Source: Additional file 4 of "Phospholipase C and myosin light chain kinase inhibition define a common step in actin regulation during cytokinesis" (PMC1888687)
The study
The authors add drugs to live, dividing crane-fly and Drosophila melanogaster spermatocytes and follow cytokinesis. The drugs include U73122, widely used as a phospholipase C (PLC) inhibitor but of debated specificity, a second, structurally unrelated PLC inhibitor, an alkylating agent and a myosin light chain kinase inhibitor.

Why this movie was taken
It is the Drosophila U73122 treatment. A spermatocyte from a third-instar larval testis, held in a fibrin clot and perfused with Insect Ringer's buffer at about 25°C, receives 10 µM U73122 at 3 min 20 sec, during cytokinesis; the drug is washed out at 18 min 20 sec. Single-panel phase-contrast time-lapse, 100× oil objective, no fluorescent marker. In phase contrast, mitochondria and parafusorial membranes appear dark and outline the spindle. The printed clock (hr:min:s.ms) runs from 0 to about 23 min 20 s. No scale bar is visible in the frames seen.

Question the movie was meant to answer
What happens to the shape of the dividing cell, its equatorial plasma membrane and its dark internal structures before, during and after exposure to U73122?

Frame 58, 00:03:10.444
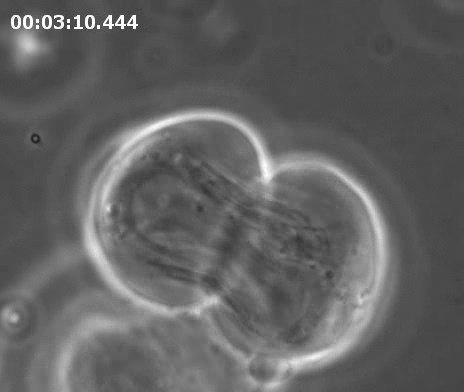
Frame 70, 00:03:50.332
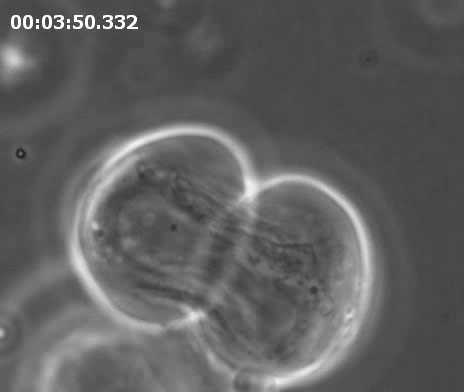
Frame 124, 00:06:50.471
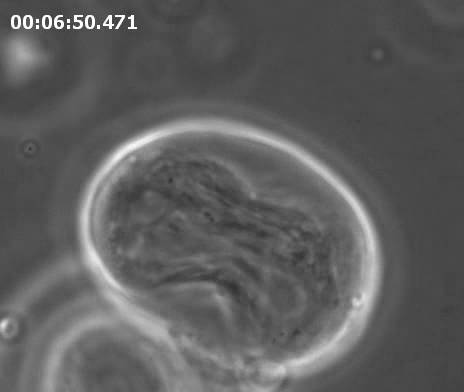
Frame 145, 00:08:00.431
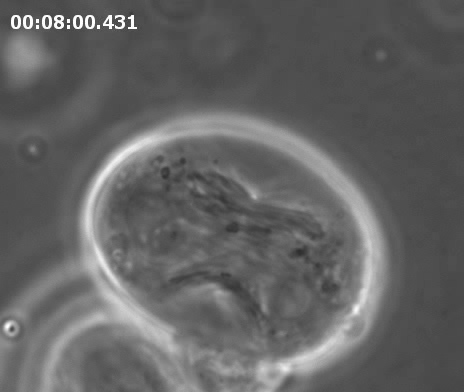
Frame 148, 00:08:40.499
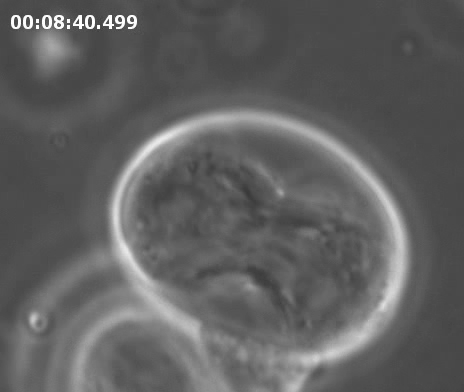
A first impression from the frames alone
Minutes-long hold followed by abrupt, apparently ordered release of the furrow. Frames show the free-side cleft keeping about its depth for nearly three minutes in U73122 and then opening within about 20-30 s. Earlier notes, with denser frames, place neighbour-side flattening at about 6:00-6:10, loss of the cross-cell furrow band by 6:20 and free-side opening at 6:20-6:40. A gradual loss of contractile force would more simply give slow backsliding. Inference: anchorage or ring continuity may fail at one site and the failure then propagate like an opening rupture, starting at the contact side. Contact hides part of that side, so the order is uncertain.

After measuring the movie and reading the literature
A stalled furrow lets go from one side
In one dividing fly spermatocyte given the PLC inhibitor U73122, the furrow stalls for about two and a half minutes and then opens within about 40 seconds, first on the side touching a neighbour, then across the middle and last on the free side.

What is missing comes first: no marker shows the ring, no second touching cell was filmed in this drug, and no view looks down the spindle. The order below rests on one cell of five treated.

A dividing Drosophila spermatocyte stops furrowing in U73122, stalls for about two and a half minutes, then reopens within about 40 s. Images are 10 s apart. The free-side cusp barely moves from 4:10 to 6:20. The side touching a neighbour slips outward from about 5:40, still shows a cleft at 6:00, and is flat at 6:10. The band crossing the cell, which I take to be the furrow above and below focus (inference), keeps its contrast to 6:10 and is lost at 6:20. Allowing for movement of the cell contents, its neighbour-side segment is half lost at 6:10 while the other three are intact; all are lost at 6:20. My first measurement had overstated that step. The free cusp is last: sharp at 6:20, partly covered at 6:30, gone at 6:40. Focus is steady between 6:00 and 6:20, but shifts a little at 6:40.

The other cells divide. In crane-fly U73122 and Drosophila ML-7 cells one edge opens while the opposite notch stays, but slowly. So 3 of 5 treated cells open one-sidedly. In the two ET-18 cells both edges start nearly together. The isolated Drosophila cell among these also stalls and then opens in about a minute, so a stall followed by fast opening needs neither contact nor an ordered start. The untreated cell does not regress.

The source paper plots the stall and rise (Fig. 2F), and one panel of Fig. 2D, labelled 06:40, shows the free cusp left alone, without comment. Fig. 7B shows a U73122-treated cell with no equatorial phospho-myosin or F-actin band, already round, so it cannot give order.

The nearest paper I opened reports myosin leaving one furrow site before regression in Sar1-depleted spermatocytes. What is left as new is side order at 10 s spacing after acute drug, in one cell.

I favour uneven failure of the ring or its membrane hold, beginning at the contact side (about 50%). Whole-ring weakening, exposed first where load or depth differs, is close behind (about 35%). A travelling rupture is allowed, not shown. Myosin and membrane markers in touching and isolated cells, viewed end-on, would decide.

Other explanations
1. Whole-ring weakening, with the contact side opening first through shape, furrow depth or neighbour load (about 35%). FOR: two-sided starts in S6 and S5; early slipping on the contact side. AGAINST: sharp free cusp after band loss.
2. The neighbour pulls the membrane off (can act with either; untested). FOR: in this one touching cell the start is at the contact. AGAINST: in S3 and S9 the furrow opens on one side with no cell seen pressed on that furrow; S9's tissue contact is near the pole, not the furrow.
3. Optical cause, from contact halo or cell shift, for the neighbour-first step (about 15%). FOR: fixed-line value overstated it, and halo hides part of the edge. AGAINST: no refocus at 6:00-6:20 and the cleft disappears by eye. The middle-before-free order does not depend on that edge.

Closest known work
PMC11050551 (opened), the nearest: in Sar1/COPII-depleted Drosophila spermatocytes, ring myosin disappears from one furrow site and the membrane returns to its initial state. Same: cell type, one-sided ring loss with regression. Differs: RNAi, 60 s frames, membrane supply as cause. Left as new: the side order at 10 s spacing after acute PLC inhibitor, in one cell.
PMC3758542 (opened): Syndapin mutant spermatocytes often ingress asymmetrically, then regress (85.7%, n = 7). Differs: the asymmetry is in ingression.
PMC1888687 (source, opened): plots the stall and rise.
PMC12916326 (not opened, abstract only): band cutting and anchoring in embryos.

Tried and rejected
Refocus as cause of band loss: rejected for 6:00-6:20. My fixed-line claim that the neighbour segment was fully lost at 6:10: replaced by half lost. My earlier statements that S5 opens asymmetrically in time, that S9's opening side is the side touching tissue at the furrow, and that Fig. 2D 06:10 shows the lopsided state: withdrawn. One-sided release as a rule: rejected (S6, S5). S6 notch depth: unstable, discarded; its edge tracking has a refocus step at frames 256-259, so the exact start is uncertain. Kymograph alone: confounded by cell shift at drug addition. S5 samples at frames 105-111 are out of focus and ignored.

